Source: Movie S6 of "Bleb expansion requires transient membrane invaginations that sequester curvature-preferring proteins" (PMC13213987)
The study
The authors film blebs, the rounded protrusions that form when the plasma membrane locally detaches from the actin cortex, in several cultured cell lines, and ask how membrane shape and membrane proteins are organised while a bleb forms.

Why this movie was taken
It is part of a survey of where membrane-associated proteins are found during blebbing. A living human HT1080 cell co-expresses GFP-Cav1 (green; Caveolin-1, an integral membrane protein of caveolae) and mCherry-FBP17 (magenta; a cytosolic F-BAR-domain protein that can bind curved membrane). According to the methods, HT1080 cells were treated with 200 µM CK666 for at least 1 h before bleb imaging, at 37 °C on a confocal microscope. Three panels show the same field: left, merge; middle, green channel; right, magenta channel. The printed clock runs from 0 to 104 s over 14 frames, about 8 s apart if evenly spaced. Scale bar 2 µm.

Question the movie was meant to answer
Where are Cav1 and FBP17 located in the course of a bleb, and how do their distributions compare over time?

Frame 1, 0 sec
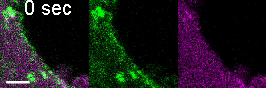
The edge of this HT1080 cell is a plasma membrane held against a thin, myosin-contracted actin cortex by linker proteins. Where the attachment fails or the cortex tears, cytoplasmic pressure drives the membrane out as a bleb; in other work, a new cortex then assembles beneath it and pulls it back. CK666 blocks Arp2/3, so the cell makes less branched actin, which tends to favour blebs over lamellipodia. The two reporters should respond differently. Cav1 is embedded in the membrane, where caveolae are small invaginations that can flatten under tension and so act as a membrane reserve. FBP17 is cytosolic and can flow into a bleb with the fluid, but its F-BAR domain can also settle on curved membrane. The movie tests whether either protein gathers at particular places as a bleb forms.

Most of the edge is now smooth and unblebbed. Cav1 lines it in a patchy row, with brighter clusters at or just inside the membrane that probably represent grouped caveolae or Cav1 endosomes. FBP17 is mostly diffuse through the cytoplasm, without a clear rim, though small FBP17 spots sit with one Cav1 cluster on the unblebbed edge. At the lower end of the edge, faint FBP17 extends beyond the Cav1 row into small bulges, probably blebs already present, with Cav1 left mainly along their base. Beneath these bulges FBP17 is already raised on the Cav1 row, to about twice the cytoplasmic level, so the two proteins already share a base there.

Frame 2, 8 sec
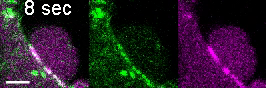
The cell has pushed out a large bleb, roughly 4 µm across, within one 8 s interval, fast enough to suggest pressure-driven cytoplasmic inflow. FBP17 fills its lumen at about 1.3 times its level in the cell body, as expected if cytosol enters while organelles stay behind.

Cav1 behaves differently: its punctate row stays along the former cell edge, now the bleb's base, while the bleb's rim carries only faint, sparse signal. The row also brightens about 1.5-fold along its central part, while the unblebbed edge just above does not. Because Cav1 is embedded in membrane, some membrane has probably stayed there and become concentrated, perhaps as invaginations or tubules held on the old cortex while the surrounding membrane lifted away.

FBP17 has meanwhile risen more than twofold along the central base, as an interrupted bright line overlapping that row. The line runs down to the lower base, where FBP17 was already raised, but not up the unblebbed edge, apart from the spot at its Cav1 cluster. FBP17 probably binds membrane newly curved by detachment, though binding to proteins of the old cortex could also explain this. Which came first, detachment or FBP17 recruitment, is not resolved at this interval.

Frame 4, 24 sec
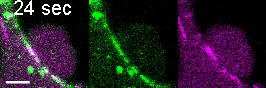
The bleb has stopped expanding and sits near a plateau, its far side having drawn in only slightly. This suggests that pressure and membrane-cortex tension are close to balanced. Neither reporter forms a bright rim on the bleb, but without an actin marker cortex reassembly cannot be judged.

Along the base, the two proteins begin to diverge. Cav1 persists and its beads merge into a more continuous row reaching further up the cell edge, perhaps because membrane carrying caveolae gathers there, although a small focus change could also contribute. FBP17 stays strong in one central segment, while the spot below it weakens by 24 s. FBP17 is therefore not simply following Cav1; it probably binds, and partly leaves, a subset of the retained membrane.

The large Cav1 bodies beneath the base shift position, and one now abuts the row, consistent with mobile endosomes or caveolar clusters; fusion is not resolved. A separate FBP17 streak without matching Cav1 appears deeper in the cell at 24 s, identity unknown.

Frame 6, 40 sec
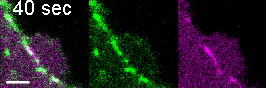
The bleb has begun to retract. Its far side draws in by roughly 0.9 µm over 16 s, far slower than it expanded, and its round outline becomes flatter and more angular. Slow, uneven shrinkage fits a new contractile cortex pulling on the membrane from beneath, though actin is not labelled here.

The old base stays almost in place, moving inward by only 0.1-0.2 µm as the bleb shrinks toward it, so the retained Cav1 and FBP17 are not yet cleared by retraction. By 40 s Cav1 has separated into distinct patches at little changed brightness. FBP17 holds its level at 32 s, then by 40 s thins into a narrower, dimmer line that crosses a gap between Cav1 patches, and it weakens on the lower base too. This strengthens the view that the two proteins mark overlapping but different parts of the base; FBP17 is probably leaving.

Cav1 inside the bleb does not change, and near the upper rim it is at most slightly brighter, so little Cav1 has yet gathered on the bleb membrane. The deep FBP17 streak has shrunk to a weaker spot at its inner end by 32 s and is gone by 40 s, so it was transient or left the focal plane.

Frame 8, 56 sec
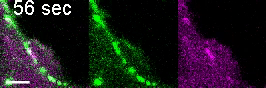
The bleb keeps retracting, its far side coming in by another 0.9 µm or so over 16 s. This pace matches the previous interval, as expected if a contractile cortex now lies beneath the membrane. The dome flattens toward the old base, which stays in place.

Cav1 now becomes visible on the bleb membrane itself, first as a spot near the upper neck at 48 s, then as a thin line along the upper rim by 56 s. Shrinking area could concentrate the sparse Cav1 already there, and falling tension could let caveolae re-form. Lateral movement from the neck is also possible, but the base row does not visibly empty.

FBP17 does not form a matching rim. Its line along the base breaks into separate spots at 48 s, then is again clear only as a short segment at the inner end of one Cav1 patch, with the lower part faded. FBP17 therefore probably binds reversibly, while Cav1 persists. The deep Cav1 bodies also change, but cannot be tracked individually.

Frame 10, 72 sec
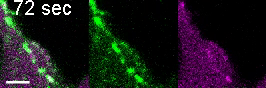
Retraction slows markedly: the far side comes in by only about 0.3 µm over 16 s, a third of the earlier pace, and the outline stays smooth. The main Cav1 patches of the old base hold their positions and brightness, so the bleb membrane is drawing back toward a nearly stationary line of retained membrane.

The faint Cav1 rim persists and reaches further around the bleb, as scattered spots rather than a solid line. This fits Cav1 becoming denser as the membrane area shrinks, although re-forming caveolae would look the same here.

FBP17 has nearly left the central base segment, dimming by 64 s to a weak spot although Cav1 remains beside it. At 72 s FBP17 brightens again as a compact spot on the lower-base Cav1 patch, a place that carried its line earlier and never fully lost it. A second spot stands out on Cav1 at the unblebbed edge, far from the bleb. This supports local, reversible FBP17 binding, probably to membrane that is being reshaped, perhaps an invagination or endocytic site; internalisation is not seen. The deep Cav1 body is gone by 72 s, having moved away or left focus.

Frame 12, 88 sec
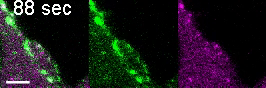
Retraction has stalled: the bleb's far side shows no measurable inward movement over 16 s, leaving a low dome outside the old base. Pull from a new cortex may now be balanced by resistance from the compressed cytoplasm and crowded membrane.

Cav1 on the bleb membrane sharpens by 88 s into a beaded rim reaching the lower flank. Caveolae may be re-forming as tension falls, although clustering or folded membrane could look the same. The main Cav1 patches of the base persist, so the bleb still has two Cav1 lines, the old base and the new rim. Between the patches, however, a small central bead dims at 80 s and is no longer distinct at 88 s; it may have dispersed, joined the lengthened upper patch, moved inward or left focus.

FBP17 binding varies in duration. Its lower-base spot lasts through 80 s, then fades; another appears above the upper neck at 80 s and dims at 88 s. A spot on the bleb's shoulder, overlapping rim Cav1, is present at both 80 and 88 s. At the unblebbed edge, FBP17 recurs on the Cav1 cluster that bore it at the start, and the spot that stood out there at 72 s persists and brightens. FBP17 is therefore no longer confined to the base, and its binding to some Cav1 sites does not require local bleb detachment.

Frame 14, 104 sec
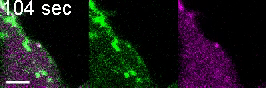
The bleb remains stalled without being fully reabsorbed: its far side shows no clear inward movement over 16 s, leaving a low dome outside the old base and the cell edge about 0.7 µm further out than at the start. A rebuilt cortex may now be holding this membrane, though actin is unlabelled.

Cav1 still marks the upper base in one bright patch. At the lower base a second Cav1 body appears just inside the patch by 96 s and stays, either split from it or delivered from the cytoplasm, while the outermost patch dims by 104 s. The rim is less beaded than at 88 s but persists as a thin line with a shoulder spot, at about the same average brightness. Cav1 thus stays on the bleb membrane, but this does not show further caveola re-formation.

FBP17 stays at that shoulder spot, seen since 80 s, which is compact and overlaps Cav1 at 104 s, perhaps on a small fold or invagination. The bright FBP17 spot on Cav1 at the unblebbed edge, present since 72 s, also remains. Its upper-neck and deep spots at 96 s are gone by 104 s. Overall, Cav1 is retained at the old base throughout, whereas FBP17 gathers there early and leaves, then binds at scattered sites, some brief and some lasting 24-32 s or more, only some with Cav1.

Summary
A bleb forms when cytoplasmic pressure pushes out plasma membrane that has come free of the actin cortex. In other work, a new contractile cortex then pulls it back; actin is unlabelled here. Between 0 and 8 s this cell pushed out a bleb about 4 µm across, which had stopped expanding by 24 s. It retracted at about 0.9 µm per 16 s from 24 to 56 s, slowed, and stalled as a low dome from about 72 to 104 s.

Cytosolic FBP17 entered with the cytoplasm, whereas most visible Cav1 stayed along the old edge, now the bleb's base, and brightened there about 1.5-fold by 8 s. Some caveolar membrane was therefore probably held and concentrated there, perhaps as invaginations or tubules on the old cortex; a companion movie of another cell type is described as showing tubules continuous with the base membrane. FBP17 concentrated on this line by 8 s, held until 32 s, narrowed to one segment by 56 s and had nearly left the central base by 72 s. Cav1 outlasted it, breaking from a row at 24 s into patches, most still present at 104 s. A weak Cav1 rim appeared on the retracting bleb from 48-56 s and stayed, and FBP17 later formed spots at scattered sites, some brief and some lasting.

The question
Cav1 lines the edge before blebbing (0 s), stays at the base of the expanded bleb (8-24 s) and persists there in patches (56-104 s). It is sparse on the bleb membrane until retraction, when a weak rim appears. FBP17 is mostly diffuse at 0 s, except under small existing bulges and at a Cav1 cluster on the edge. It fills the bleb at 8 s, while also gathering on part of the Cav1 line (8-32 s). It then fades from the base (40-72 s) and appears as spots, such as the lower-base spot at 72-80 s and the shoulder spot at 80-104 s.

The movie answers location and comparison clearly for this one bleb. It answers only partly overall, because 8 s sampling misses the order of detachment and FBP17 recruitment, and membrane shape is unresolved. In a companion movie at about 1 s per frame, another bleb has lifted about 4 s before FBP17 appears at its base, which favours detachment first.

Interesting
1. The Cav1 row breaks into patches that end up inside the new cell edge. Retained membrane might be dividing into vesicles or endosomes, or may remain connected to the surface. The breakup is clear; internalisation is a guess. A membrane-impermeant dye added after retraction, or correlative electron microscopy, would test surface connection; dynamin inhibition would test scission.

2. FBP17 leaves the base while Cav1 stays. In a companion bleaching movie, FBP17 at a bleb base recovers within seconds while most Cav1 does not, so FBP17 exchanges with the cytosol and can leave once its target changes. In other cells FBP17 favours caveolar clusters, and tension-linked phosphorylation inhibits its membrane bending (PMC6925243). Here it may recognise a short-lived membrane shape or lipid state, or bind a cortical partner that disassembles. Confidence in the loss is high, in its cause low. Mutants of the F-BAR domain, the SH3 domain and the neighbouring disordered region, which senses curvature more strongly in vitro (PMC7649350), imaged every second with actin and dynamin markers, could separate these.

3. The bleb stalls unresorbed, leaving the edge about 0.7 µm advanced. The new cortex may have stabilised it, or CK666 may have weakened retraction, since Arp2/3 is reported to support cortex regrowth and retraction of laser-induced blebs in HeLa cells (cited in PMC7028084). The stall is clear over the last 32 s, but later retraction is possible. Longer movies with actin and myosin markers, with and without CK666, would test this.

